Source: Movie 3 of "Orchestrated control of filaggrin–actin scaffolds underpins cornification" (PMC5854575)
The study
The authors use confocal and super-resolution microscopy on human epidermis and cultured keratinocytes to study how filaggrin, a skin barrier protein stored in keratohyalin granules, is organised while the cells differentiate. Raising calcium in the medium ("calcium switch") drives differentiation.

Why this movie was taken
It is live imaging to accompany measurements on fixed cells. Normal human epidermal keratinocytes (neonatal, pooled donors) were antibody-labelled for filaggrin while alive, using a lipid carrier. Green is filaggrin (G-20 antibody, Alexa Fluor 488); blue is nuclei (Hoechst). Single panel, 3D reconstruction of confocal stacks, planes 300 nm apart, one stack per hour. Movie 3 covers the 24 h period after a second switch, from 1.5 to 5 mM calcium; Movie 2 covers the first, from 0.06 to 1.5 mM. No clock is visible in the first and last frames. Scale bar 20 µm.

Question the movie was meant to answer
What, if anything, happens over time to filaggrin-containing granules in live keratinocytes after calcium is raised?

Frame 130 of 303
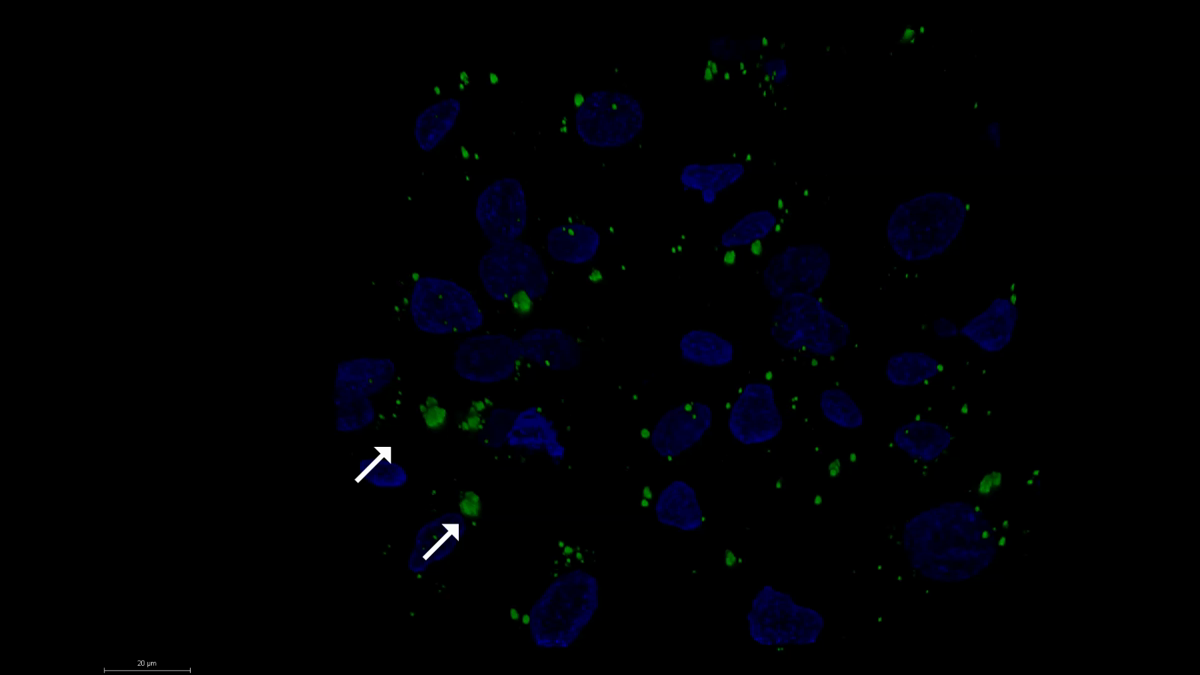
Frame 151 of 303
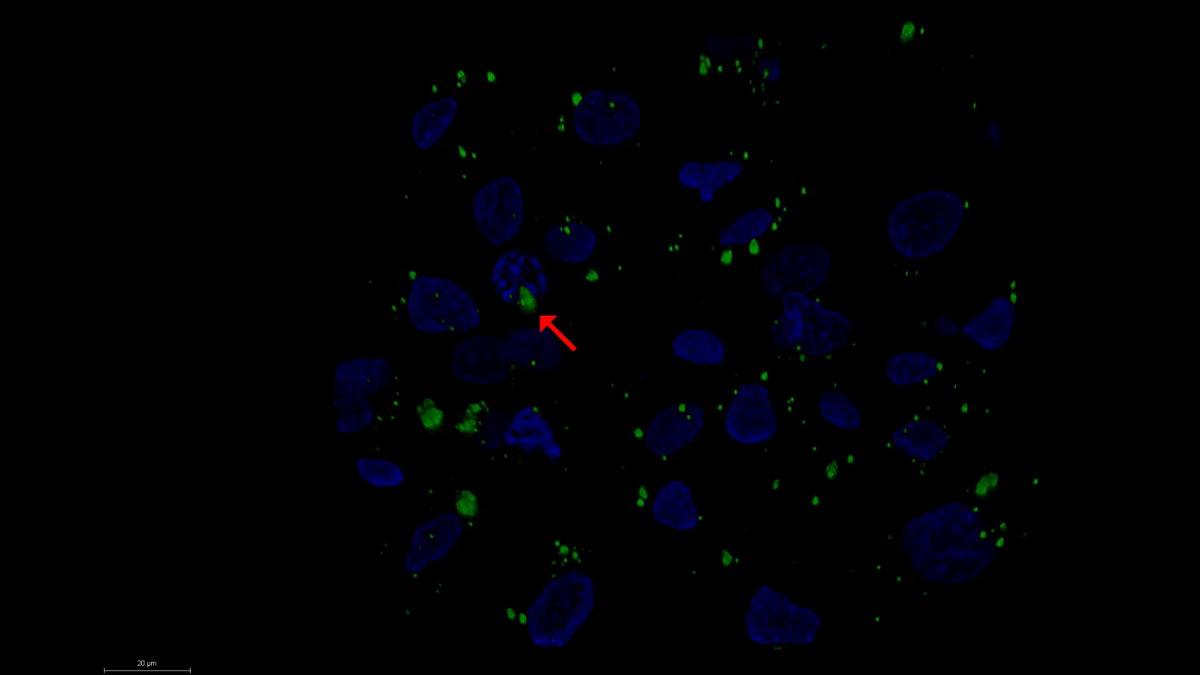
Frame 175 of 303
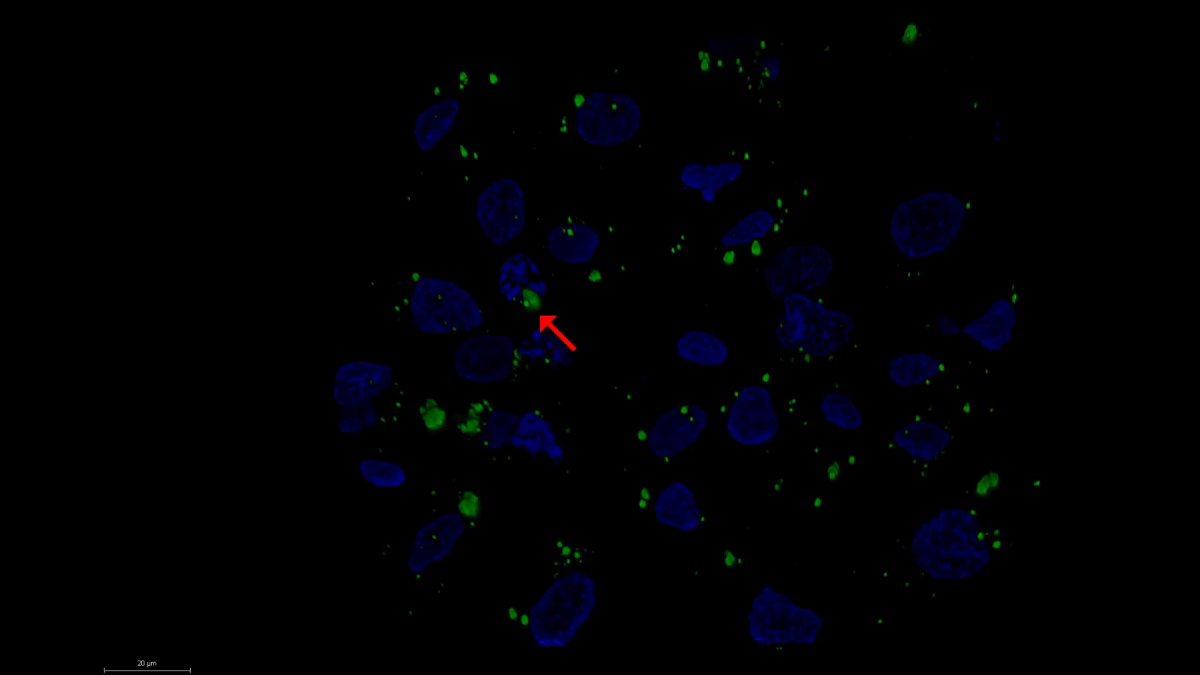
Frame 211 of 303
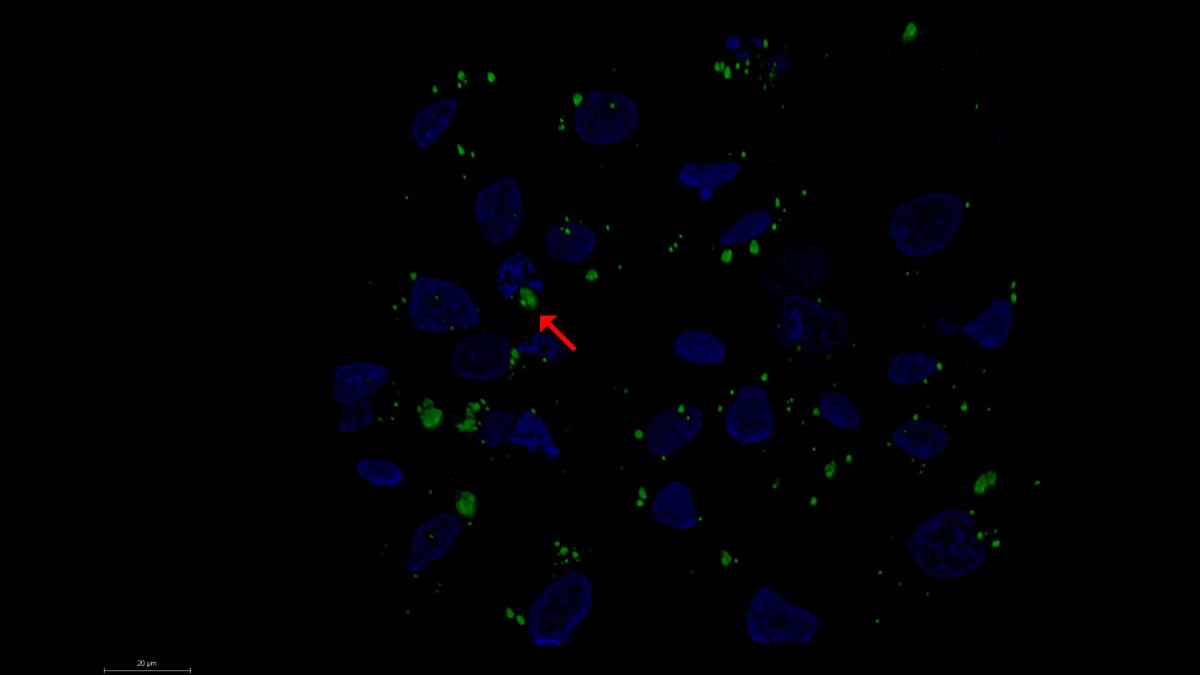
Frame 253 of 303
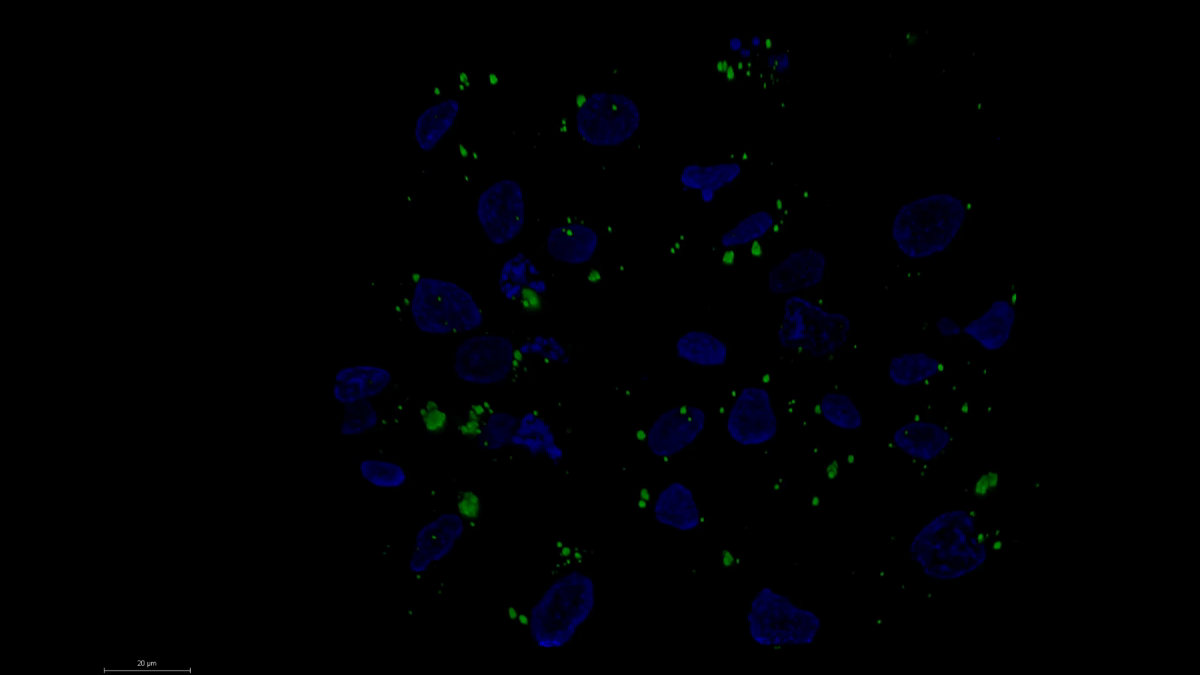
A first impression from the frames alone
A filaggrin body reshapes as its nucleus condenses, then stays lodged in a chromatin gap. Seen: the body is a compact lump beside a smooth nucleus at frame 130. At 151 it is a tapered wedge overlapping coarse chromatin. By 175 it is blunter and sits in a notch, where it stays to the end. Inference: the body may be soft enough to be moulded by the contracting nucleus, may indent it, or may occupy a local gap in the envelope. Known: viscous keratohyalin granules deform nuclei in other work. The body neither spreads through the nucleus nor disperses, so if the envelope opened, filaggrin did not visibly mix with the chromatin. Only one cell shows this clearly, and a projection cannot show entry.

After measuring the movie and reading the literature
Filaggrin lump shifts once as nucleus collapses
In one skin cell, the large filaggrin lump beside a suddenly shrinking nucleus moves about 1.6 micrometres and changes outline in the same step, then stays almost still; the authors had already marked this event as filaggrin intruding into the nucleus.

The decisive tests cannot be run here: there is no side view, envelope marker, photobleaching or lysosome label, and the clear event is one cell at about 11 distinct views. What follows describes that cell in projection.

Its nucleus shrinks from about 3060 to 2300 and finally 1475 square pixels while its stain turns from smooth to coarse. In the same step the filaggrin body becomes a tapered wedge (aspect ratio 1.19 to 1.79), then blunter (1.38). Its outline overlap across the step, 0.72, is below that of three comparable bodies away from newly collapsed nuclei (0.86-0.94), and in-plane rotation hardly helps. But its outline had also changed earlier beside a smooth nucleus (0.75), and its final elongation equals its first. Tilt in depth could look alike.

The firmest result is a shift. Relative to six neighbours the body moves 8.7 pixels, about 1.6 µm, in the collapse step, then 1.8, then almost nothing. It is not simply carried: nucleus and body converge vertically, and further shrinkage in the next step moves the body little. The share of the body above the lower nuclear edge rises from 0.36 to 0.65 and then falls to 0.44, which does not look like progressive intrusion.

'Lodged in a chromatin gap' goes beyond the data. Blue is nearly absent under the body at every time, and small granules over smooth nuclei also darken the blue beneath them. Neither a hole nor mixing can be judged.

Repetition is weak. Of two other collapsing nuclei, one had a moderately changed surround (third lowest of 16 windows); the other had the most changed surround, but had already changed one step earlier, where an arrow mask interferes. In Movie 2 one hand-picked nucleus dents before a large granule is seen in the dent. The full event repeats in neither other movie.

I therefore favour a body displaced, and turned or squeezed, by the cell's collapse (about 55%). Attachment, softness and cause are untested. Whether the label marks keratohyalin or an antibody-laden lysosome is open; the isotype control in Fig. S6 looks dark.

The authors already mark this event, as intrusion of a granule aggregate into the nucleus and subsequent degradation. Rapid keratinocyte nuclear shrinkage is known, and nuclear deformation by filaggrin condensates is described in a review. What is left is one measured cell that does not show progressive invasion. Original stacks, an envelope marker and minutes-scale imaging would decide.

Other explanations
Likelihoods overlap and do not sum to one.
1) Out-of-plane rotation, tilt or occlusion of an unchanged body. FOR: area and summed green fall 12-13% at 151 and elongation reverts. AGAINST: in-plane rotation recovers little (0.72 to 0.75), but out-of-plane rotation is untested. About 25% as the whole cause of the outline change.
2) Body indents or enters the nucleus (authors' 'intrusion'). FOR: more of it lies above the edge at 160 (0.65). AGAINST: this falls back to 0.44. The one Movie 2 dent preceded the granule seen in it. The display hides chromatin under green, so entry is not excluded. About 15%.
3) Soft droplet moulded by contraction. FOR: projected outline changes more than an in-plane rigid fit allows. AGAINST: no material test; shape also varied earlier. About 20%.
4) Label marks a lysosome or antibody-lipid aggregate. FOR: lipid-carrier loading. AGAINST: isotype control looks dark in Fig. S6A. Not excluded, about 25%; compatible with any motion above.

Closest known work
Nearest: PMC5854575 (opened, source): same cell, captioned as intrusion then nuclear degradation. Left as new is only a measurement: one shift of 8.7 px with no progressive advance, in one cell.
PMC8184862 (passages opened): live tagged rat keratinocyte nuclei shrink within 40 min, dependent on Akt1 and actomyosin. Same nuclear event; no live granule tracking in the passages read.
PMC7099034 (passages opened): live epidermal model, nuclei shrink in xy during cornification, then DNA leaks. No live filaggrin body in the passages read.
PMC12468283 (review, passages opened): viscous filaggrin condensates deform nuclei; less viscous ones wet the surface. The primary work it cites was not found in the searches and not opened.
PMC8348711, PMC8835998 (passages opened): nothing on this event in the passages returned.

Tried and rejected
Global drift as cause of the shift: rejected using six neighbours. Progressive intrusion: not supported in projection. In-plane rotation alone: insufficient. Chromatin-gap reading: unusable, because blue is darkened under green; a first opacity test found no qualifying granules and the ring criterion was loosened. Rigid carrying by the nucleus: not supported by the vertical motion or the 160>188 step. Repetition at nuclei B and C: weak. B's very low body overlap in a check (0.27) is partly a segmentation merge. C changed before its collapse, and the red arrow that appears at 151 lies inside C's window and is masked, which may lower its 140>160 value. The first run of the window test failed part way and was repeated in a check. Automatic search of Movie 2 gave only rough candidates (first try failed); its example was chosen by eye.

